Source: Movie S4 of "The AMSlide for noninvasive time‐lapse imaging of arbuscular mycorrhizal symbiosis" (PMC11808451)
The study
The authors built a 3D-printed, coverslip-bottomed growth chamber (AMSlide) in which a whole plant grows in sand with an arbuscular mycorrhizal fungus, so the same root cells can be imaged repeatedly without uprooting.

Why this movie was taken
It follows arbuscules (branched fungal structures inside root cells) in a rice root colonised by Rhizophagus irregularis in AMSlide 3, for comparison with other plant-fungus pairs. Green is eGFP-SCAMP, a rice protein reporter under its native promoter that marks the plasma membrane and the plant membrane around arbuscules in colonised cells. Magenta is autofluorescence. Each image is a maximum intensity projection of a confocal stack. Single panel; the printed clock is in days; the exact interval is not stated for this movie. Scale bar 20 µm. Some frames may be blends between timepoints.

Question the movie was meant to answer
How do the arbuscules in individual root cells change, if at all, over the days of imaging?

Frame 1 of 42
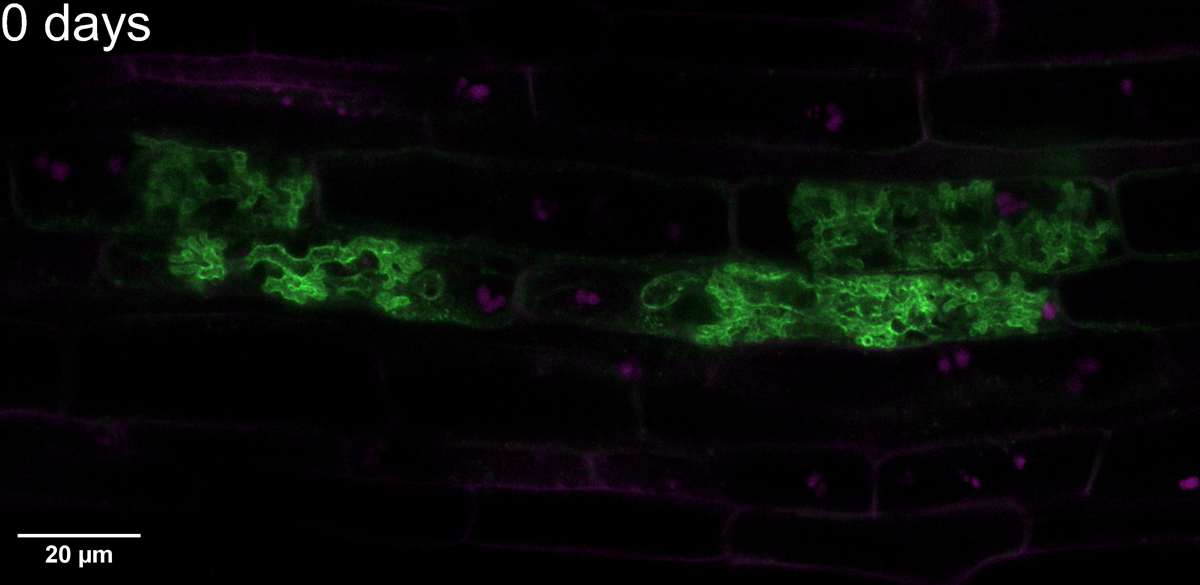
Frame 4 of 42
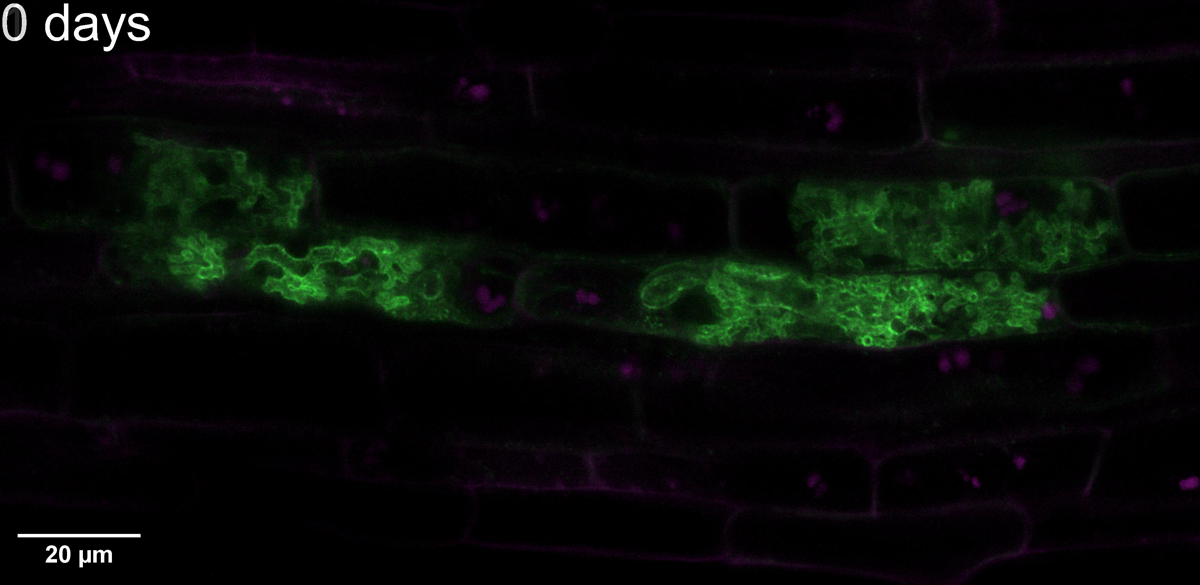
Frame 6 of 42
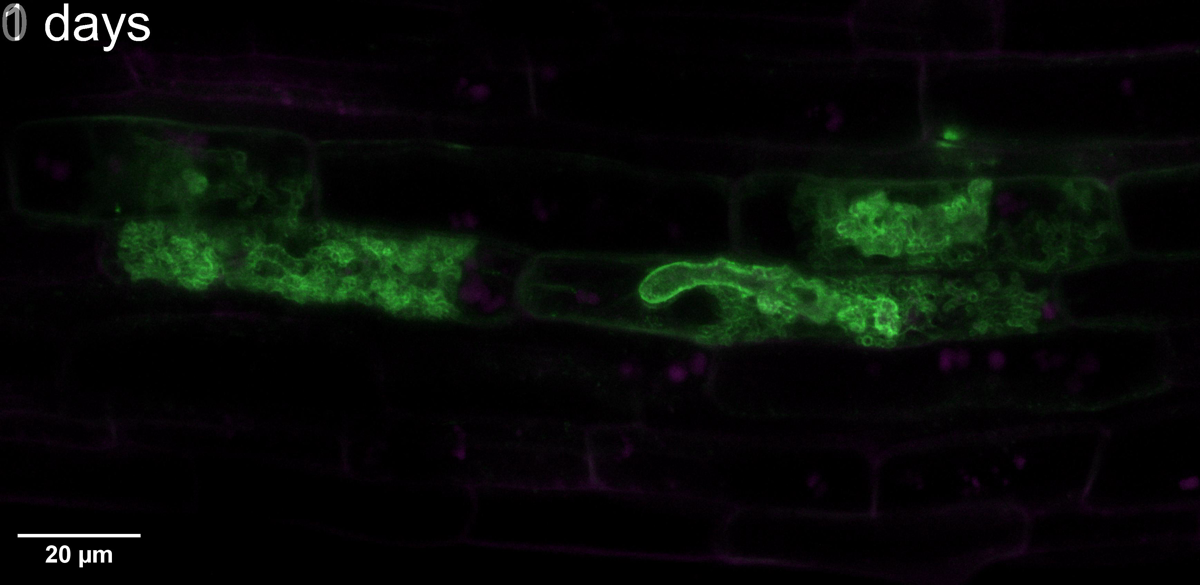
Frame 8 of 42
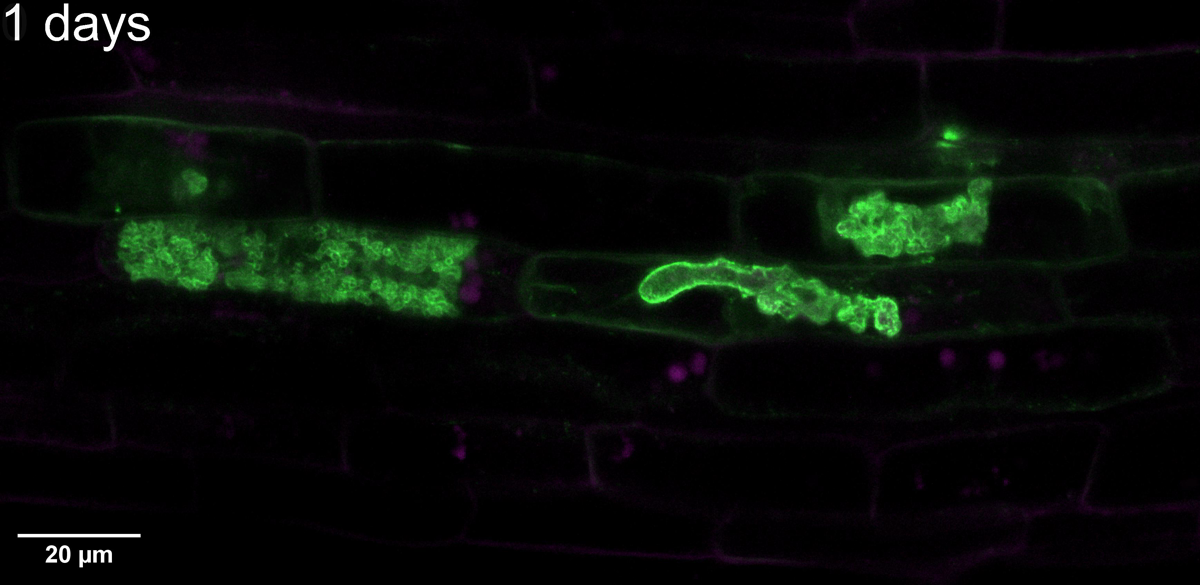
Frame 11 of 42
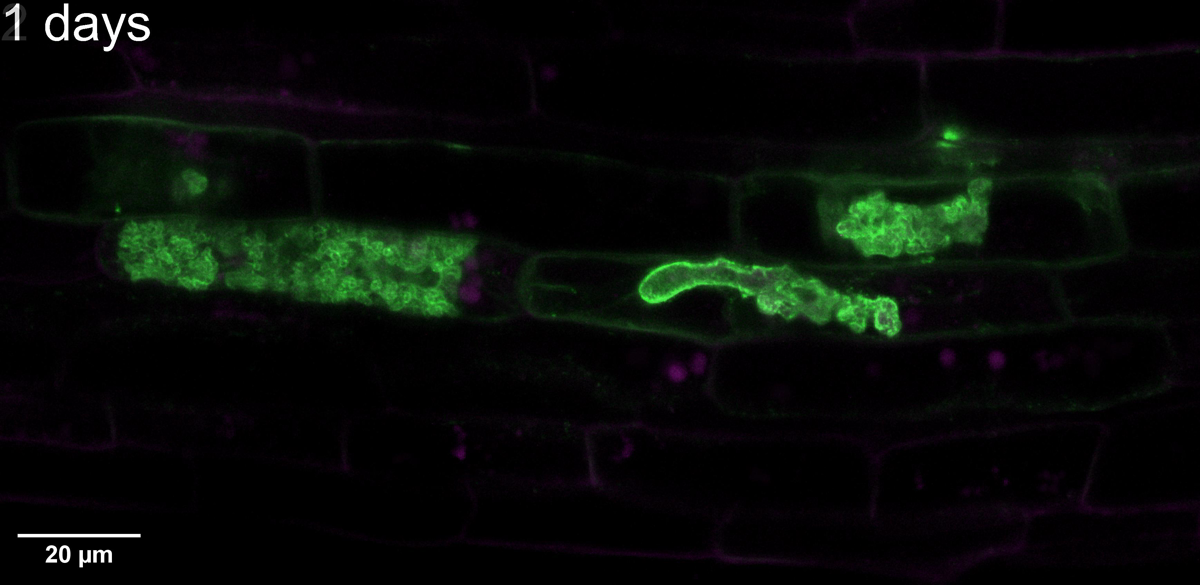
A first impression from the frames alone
One arbuscule fills its cell while three neighbours collapse, then collapses itself within the next day. Seen: between the day 0 and day 1 images the lower left arbuscule goes from patchy to nearly cell-filling, while the cell above it and the right-hand pair lose their fine branches. By day 2 the lower left has collapsed too. Known: arbuscules are short-lived and most followed with this reporter in rice last one or two days. Inference: collapse timing is set largely within each cell, perhaps by arbuscule age, because neighbours in the same root segment and the same chamber diverge. The near-full state lasted less than two days, so little time may separate full size from collapse. A wave of collapse spreading between neighbours, or delayed imaging stress, is not excluded.

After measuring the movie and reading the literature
Four neighbouring arbuscules collapse on different days
In one rice root, one of four branched fungal structures nearly filled its plant cell while the other three shrivelled, then shrivelled within the next day; the source paper already shows such mixed timing, and the movie cannot say what sets it.

What cannot be tested comes first: no arbuscule was followed from fungal entry, there are four cells at daily spacing, and there is no unimaged control. The cause of collapse timing is therefore open.

The sequence itself is real. Arbuscules are short-lived branched fungal structures inside root cells. In this field, 1 of 4 grew while 3 of 4 collapsed, then it collapsed within the next day. The file contains three real images, one per labelled day; the rest is cross-fading and repetition. Images are aligned and saturation is steady. The lower-left arbuscule covers 0.61, 0.84 and 0.60 of its outlined cell, and rises then falls in every one of 25 shifted outlines at all eight thresholds. The effective lit area, which needs no threshold, falls in the other three cells over both intervals. One result goes the other way: above a high threshold the upper-right cell's lit area rises on day 1, because its compact clump is brighter. There the shape carries the evidence: fine branches are gone.

It is already in print. The source paper calls development and collapse asynchronous and gives matching durations. Its Figure 3C shows four young arbuscules in another field, of which two collapse and two mature by day 1, and one of those collapses by day 2. This movie is said to be annotated in Figure S5, which could not be displayed. A 2026 paper with the same reporter and chamber followed 56 arbuscules: about three quarters lasted one or two days, and at finer sampling some filled the cell before collapsing while others collapsed early.

The other movies do not add a repeat. None of five opened shows one arbuscule growing while neighbours collapse. In the 4-hour rice movie, 3 of 3 measured cells shrink at every step over 12 hours, which fits coordinated collapse, light stress or changing focus as well as chance.

The interpretation is therefore only partly supported. Divergent neighbours argue against one trigger acting equally on all four cells at once; they do not show that each cell sets its own time. Age suits the lower-left cell, which looks young on day 0. But the least-filled cell, upper left, was nearly gone by day 1, so fullness does not give the order; it may have been collapsing already or lie partly out of depth. Daily imaging did not change whole-plant weight or colonisation, but collapse times were not compared.

This is a sound example of a published pattern, with nothing new established.

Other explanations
1. Display or focus artefact (about 3%). Against: aligned images, steady saturation, opposite changes in adjacent cells, shape change, lower-left result stable in all outline and threshold variants. For: projections only, no z data; upper-left cell dim; upper right sign depends on threshold.
2. Delayed laser or handling stress (about 7% as main cause). For: all collapses follow an imaging session; 3 of 3 cells shrink in the 4-hour movie; no unimaged control for these cells. Against: one cell grew after the same session; plants imaged daily did not differ from unimaged ones in weight or colonisation, though that does not measure collapse time.
3. Collapse spreading or coordinated between neighbours (about 15% as a contributor, overlapping with the main description). For: 3 of 4 collapse in the same 24 h, the fourth next; the 4-hour movie. Against: lifespans of 1-2 days can give this by chance; 4 cells at daily spacing cannot order events.
4. Shared feeding hypha losing supply (about 10% as a contributor, overlapping). Hyphae between cells are not visible; untested.

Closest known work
Nearest: PMC11808451 (source, opened): same reporter, chamber and sequence, called asynchronous, with durations; cause not tested.
PMC13282384 (Nat Commun 2026, opened): same eGFP-SCAMP rice, fungus and chamber; lifespans of 56 arbuscules at 24 h; at 2 h, some 1-day arbuscules fill the cell then collapse and others collapse prematurely. It proposes local, possibly cell-autonomous regulation, and neighbour status as a possible influence, but for phosphate-transporter abundance, not collapse time.
PMC13237562 (Plant Cell 2026, abstract only, not opened): variable gene activity between cells with similar arbuscules; not collapse timing.
The older Kobae imaging papers cited by the source were not found in the searches.
Left as new: nothing shown; only the untested question of what orders collapse among neighbours.

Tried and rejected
My earlier draft said the 4-hour movie repeats the pattern; measuring it showed 3 of 3 cells shrinking together, so that is withdrawn.
Branch coarseness by autocorrelation as an age measure: values overlap and one box gave an invalid 0.
Cell-membrane green as an independent collapse sign: several traces were contaminated by arbuscule signal. In less contaminated ones it rises with collapse (lower right, left end: 14, 38, 40; upper left, top: 1, 22, 8), but a wall of an uncolonised cell also rises (7, 13, 10), and the lower-left end peaks on day 1, before collapse (18, 71, 37, probably arbuscule signal), so it is not used.
Summed green as a collapse measure: upper right brightens while it shrinks.
Rates from cross-faded frames: not real timepoints.

